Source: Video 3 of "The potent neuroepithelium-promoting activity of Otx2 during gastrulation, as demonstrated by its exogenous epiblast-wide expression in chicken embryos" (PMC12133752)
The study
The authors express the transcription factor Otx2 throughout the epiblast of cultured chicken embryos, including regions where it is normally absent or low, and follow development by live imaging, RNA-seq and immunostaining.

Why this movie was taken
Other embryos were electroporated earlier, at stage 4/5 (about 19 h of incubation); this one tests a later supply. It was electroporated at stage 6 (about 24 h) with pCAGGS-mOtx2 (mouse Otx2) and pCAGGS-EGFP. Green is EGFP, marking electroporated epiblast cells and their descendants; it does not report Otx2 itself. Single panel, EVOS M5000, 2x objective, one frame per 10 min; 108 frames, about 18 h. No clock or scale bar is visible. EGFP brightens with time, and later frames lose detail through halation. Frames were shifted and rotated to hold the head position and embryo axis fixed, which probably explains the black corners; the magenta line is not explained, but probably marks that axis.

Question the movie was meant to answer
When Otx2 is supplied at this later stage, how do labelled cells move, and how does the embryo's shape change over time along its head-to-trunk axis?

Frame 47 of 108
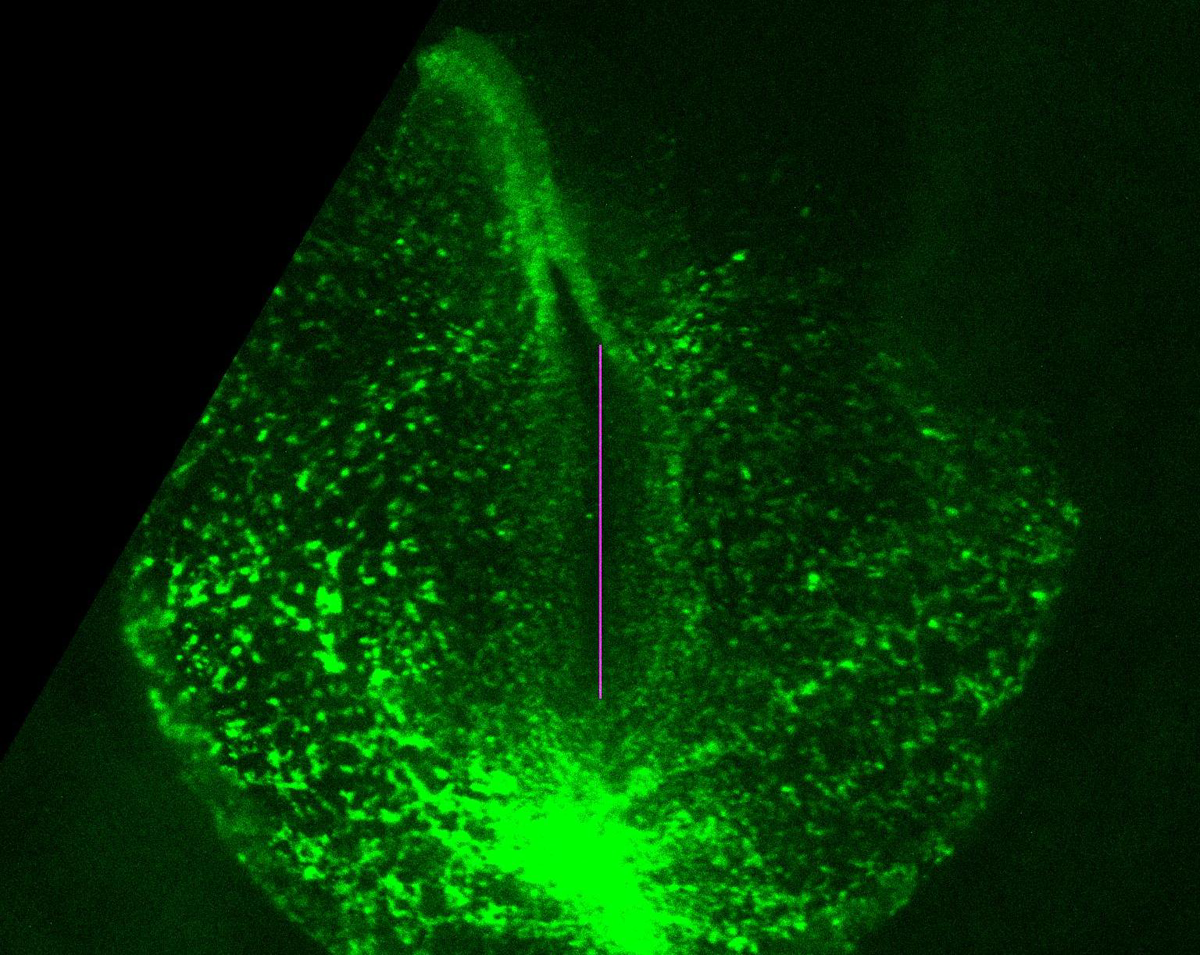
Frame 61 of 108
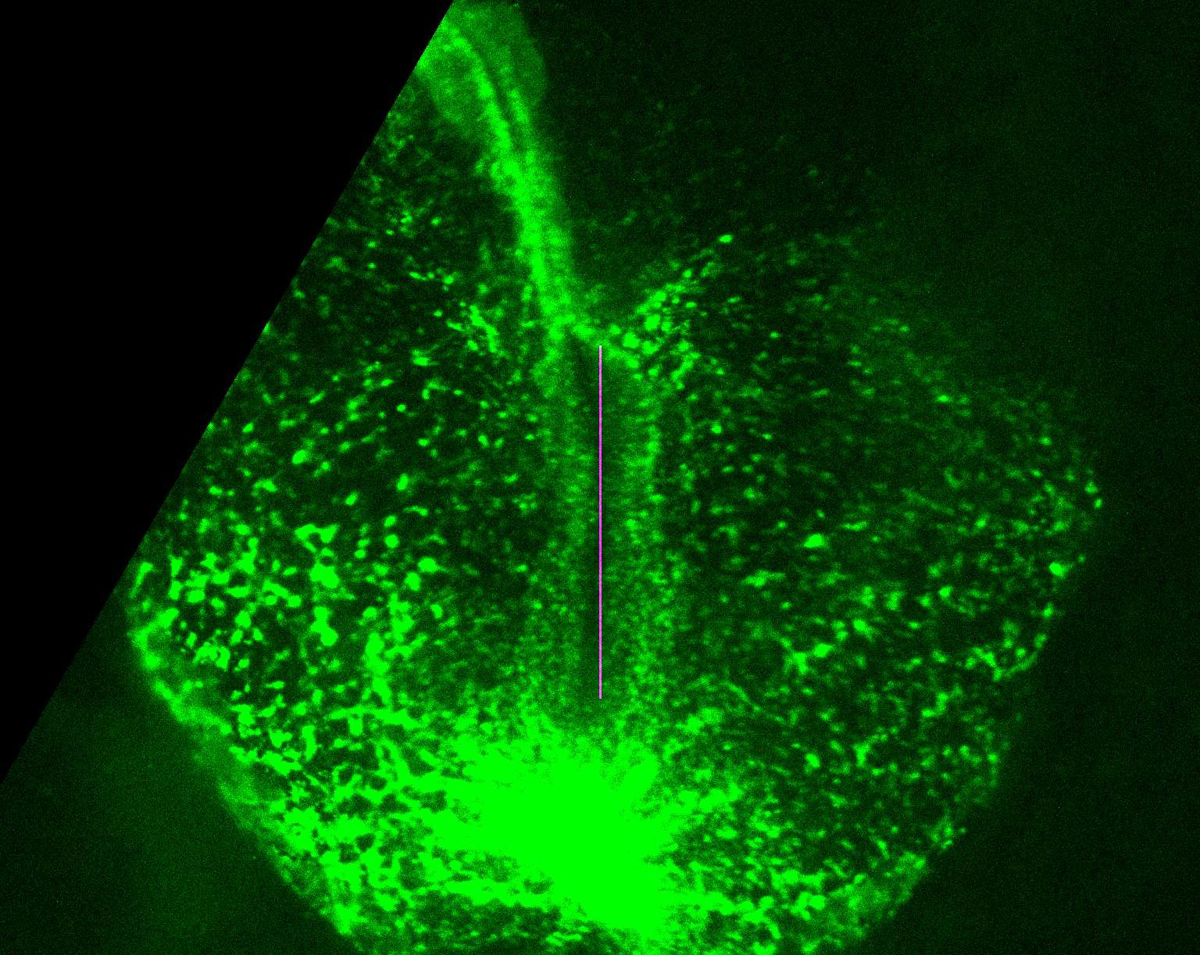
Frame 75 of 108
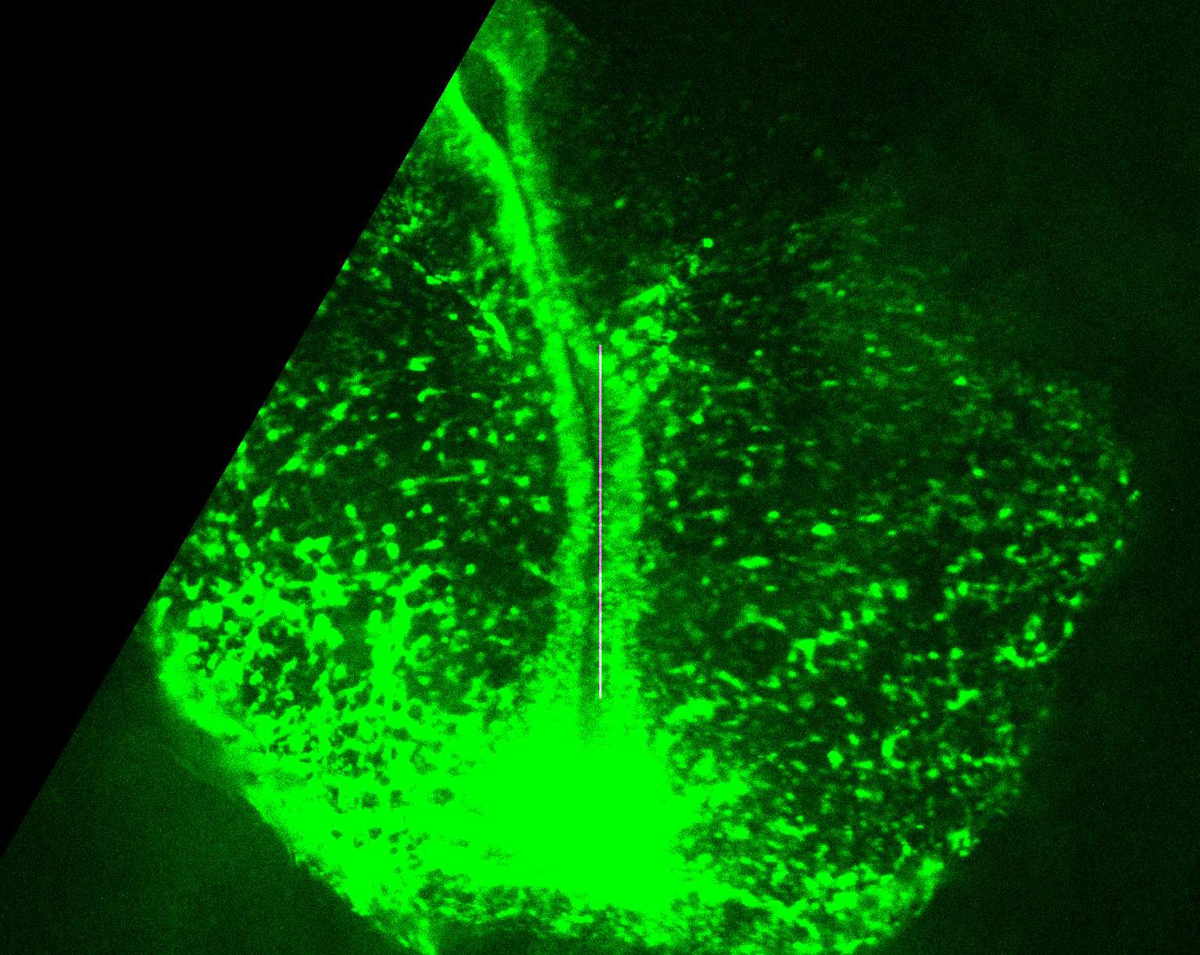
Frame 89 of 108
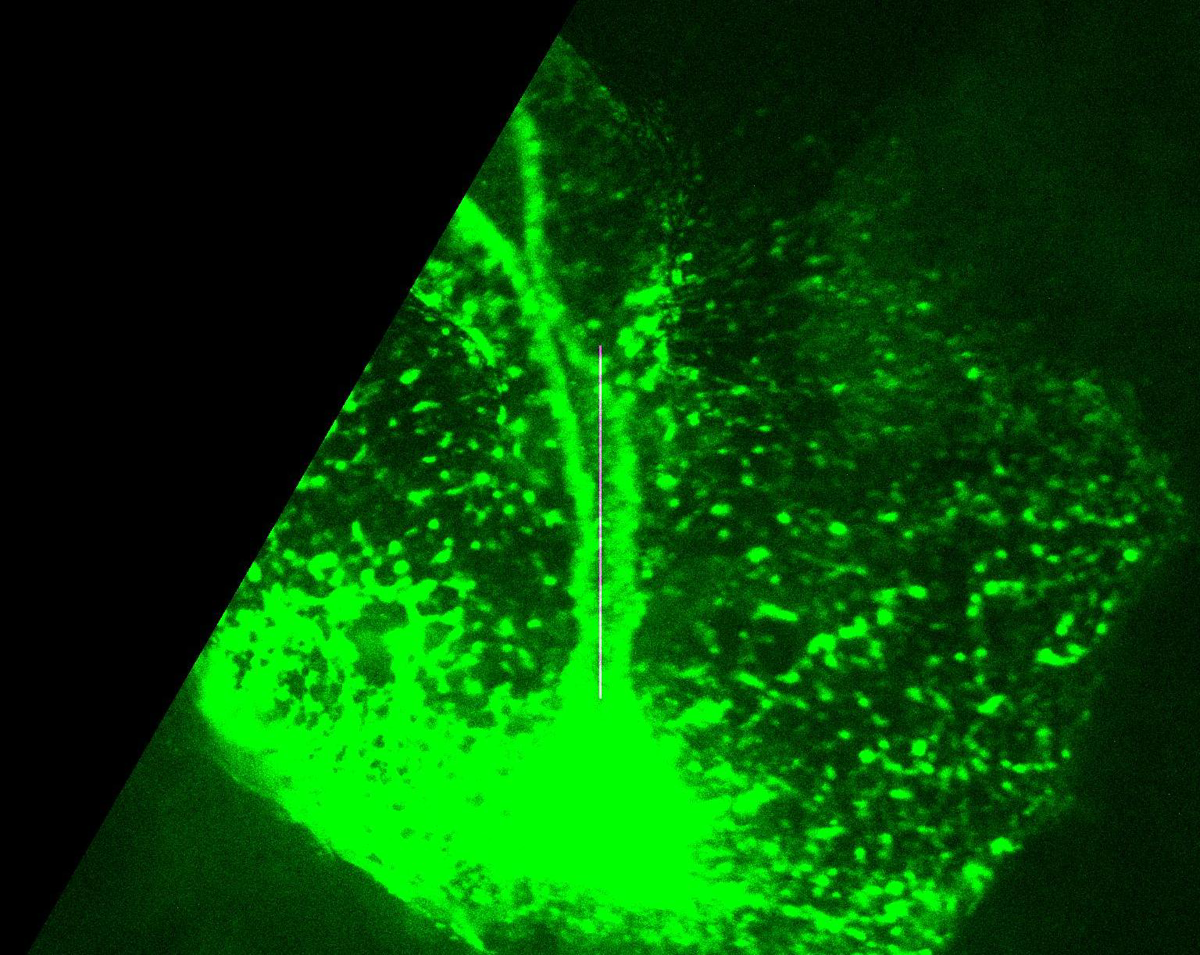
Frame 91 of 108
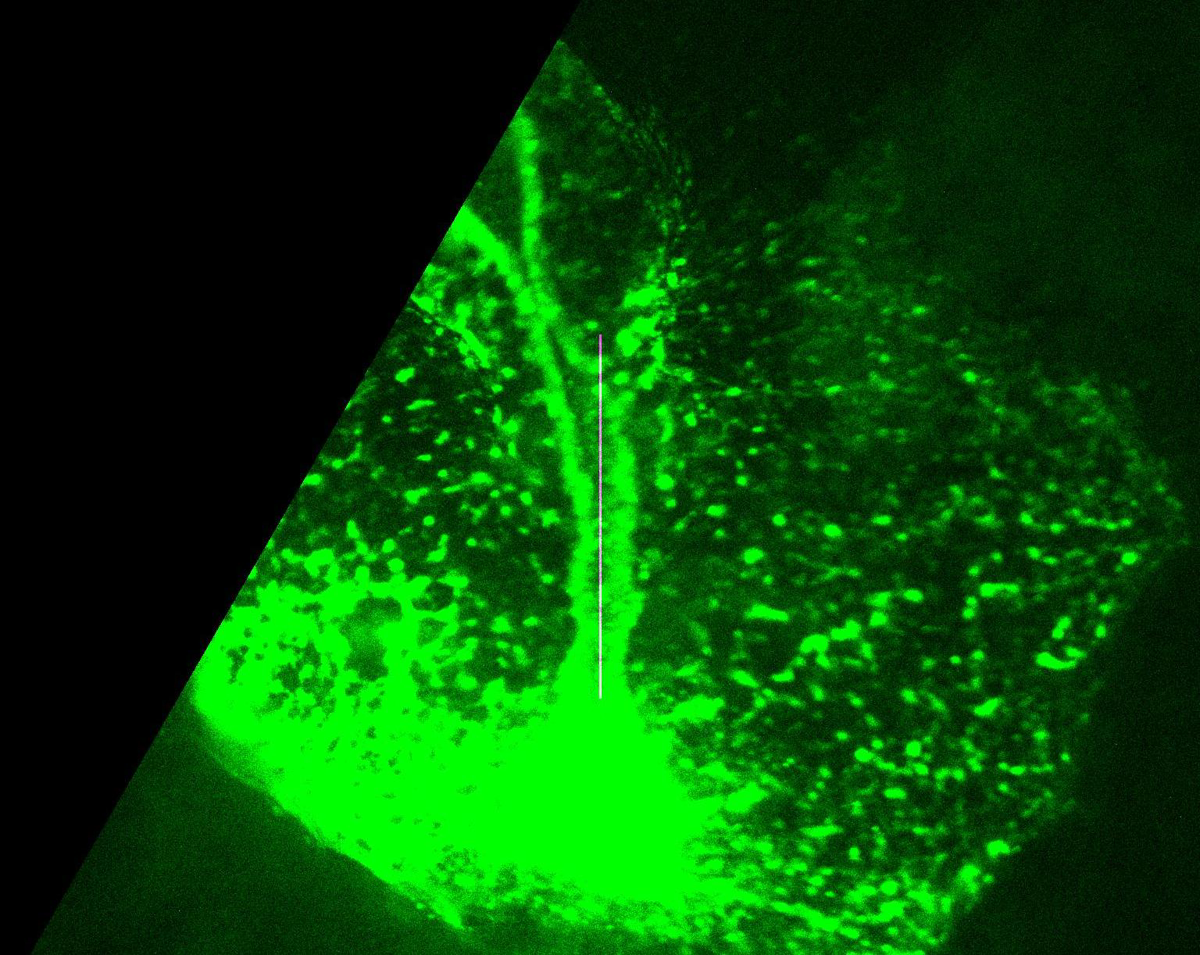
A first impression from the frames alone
Trunk keeps narrowing after it has stopped lengthening. Seen: the labelled bands beside the midline keep closing long after posterior midline cells stop moving tailward (about frames 37-47), while neck-to-patch distance is nearly constant after frame 61. Known: in normal chick, convergence is coupled to extension, and trunk folding proceeds while the posterior axis continues to elongate. Inference: the late narrowing is probably folding without axial extension, as if Otx2 cuts cell supply or posterior motility but spares bending. Culture tension or the axis-fixing realignment could contribute.

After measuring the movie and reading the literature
Trunk folds close after the trunk stops lengthening
In a chick embryo given extra Otx2, the two sides of the future spinal cord kept moving together for about four hours after that stretch of trunk stopped lengthening, but a control embryo also seems to do this briefly, so it probably reflects ordinary neural fold closure.

The test that matters most went against the attractive version of this claim. If Otx2 uncoupled fold closure from axis lengthening, a control trunk should keep lengthening until its folds meet. With saturated pixels masked and a synthetic stretch recovered correctly, the control plate also narrows at about 18% per hour with no lengthening over roughly frames 46-54, though few pixels are usable. Stage-6 EGFP-only films and sections of this embryo do not exist here.

What is seen in Movie 3 is real, in one embryo and on both sides. Until about frame 61 the trunk plate narrows 13-16% per hour and lengthens 5-11% per hour. From about 67 to 85 lengthening is near zero while narrowing fades from 13 to 5% per hour; then both stop. Patch tracking agrees: right-band patches go from 170 px apart at frame 27 to 250 at 61 and stay there, while the two bands close from 70 to 42 px between 61 and 89. Profiles show the midline gap closing with almost no saturated pixels until frame 73. It is not a perfectly clean stop: a rear left patch pair gained 10%, the front half kept stretching slightly, and part of the right band had stopped by frame 49.

Two parts of the first claim fail. Posterior cells halt at frames 37-47 only in the aligned picture, since the tissue ahead was still extending forward. Closing ends near 85-89, not 108.

In Movie 2, also given Otx2, the left side stops lengthening from frame 46 and the right from about 55 while narrowing continues. So the pattern is present in 2 of 2 other movies, control included. Its greater length in Movie 3, about 4 h, cannot be compared fairly because saturation ends the control measurement.

The best reading is the ordinary late step of neurulation, when folds rise and meet after convergence with extension; Xenopus shows the same order of phases. That the lost projected area means bending is inferred. Published sections of stage 4/5 Otx2 trunks show a thick, poorly invaginated belt, so thickening may share the work. The role of Otx2 in this phase is untested.

The paper reports that extension slows after stage 8 and ceases by stage 10, with midline convergence, and Figure 5C shows the narrowed bands. What remains new is a set of rates and times for one embryo.

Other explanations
1. Otx2 stops extension early and spares closure (first reader). About 12%. For: the phase without lengthening lasts about 4 h in Movie 3 against at most about 1.5 h measurable in the control; the paper reports arrest of extension. In control patch tracks, the left band lengthened 342 to 379 px over frames 40-52 while separation fell 170 to 116 px. Against: a check shows the same phase in the control; control measurement ends through saturation, so durations cannot be compared; stages differ; n=1 each.
2. Planar convergence balanced by thickening or ingression rather than bending. About 25% as the main part of the late phase (it overlaps the best explanation). Needs sections.
3. Saturation hides lengthening. Under 5% in Movie 3; about 30% for the control and Movie 2 results. The masked synthetic test recovered strain even at 24-26% usable pixels, but usable pixels are biased to gap and flanks.
4. Alignment artefact: under 3% for strains. It does explain the early 'halt'.
5. Culture tension or sheet distortion: about 10% as the main cause; late forward movement of the sheet edge and shortening of the posterior patch after 85.

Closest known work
Nearest: PMC9340557 (passages opened): Xenopus neural tube closure has a convergent-extension phase, then an apical-constriction phase with no overlap in time. Same order; differs in species, cell-level resolution and no Otx2. Left as new: only strain rates and timing for an Otx2 chick trunk.
PMC12133752 (opened): same movie; reports arrest and convergence, not their late order.
PMC13680966 (passages opened): chick spinal folds close by button contacts and lateral fold motion; no Otx2.
PMC13121753 (passages opened): quail junctional neural tube forms by mediolateral convergence and ingression; later region.
PMC4221472 (listing only): rumpless chicken elongation defect.

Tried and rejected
My earlier reading that the control lacks this phase: withdrawn after a check. My earlier remark that the most anterior control stretch lengthened little was wrong: its left patches went 80 to 95 px over frames 36-48.
My earlier use of only the left band in Movie 2: right-band patches (605 to 776 px pair) went 171 to 205 px apart over frames 45-60, on largely saturated patches with correlations up to 1.00; a check shows the right side still lengthening 3-5%/h until about 52.
In control patch tracks the left y500-580 stretch went 87 to 80 px over frames 44-52 while the right went 100 to 124 px: conflicting and saturated.
Frame 37-47 as end of lengthening, and narrowing to frame 108: rejected. Alignment as cause: rejected. Flow at 91-97 in the posterior region and profile peaks at rows 400-460 after frame 89: discarded.

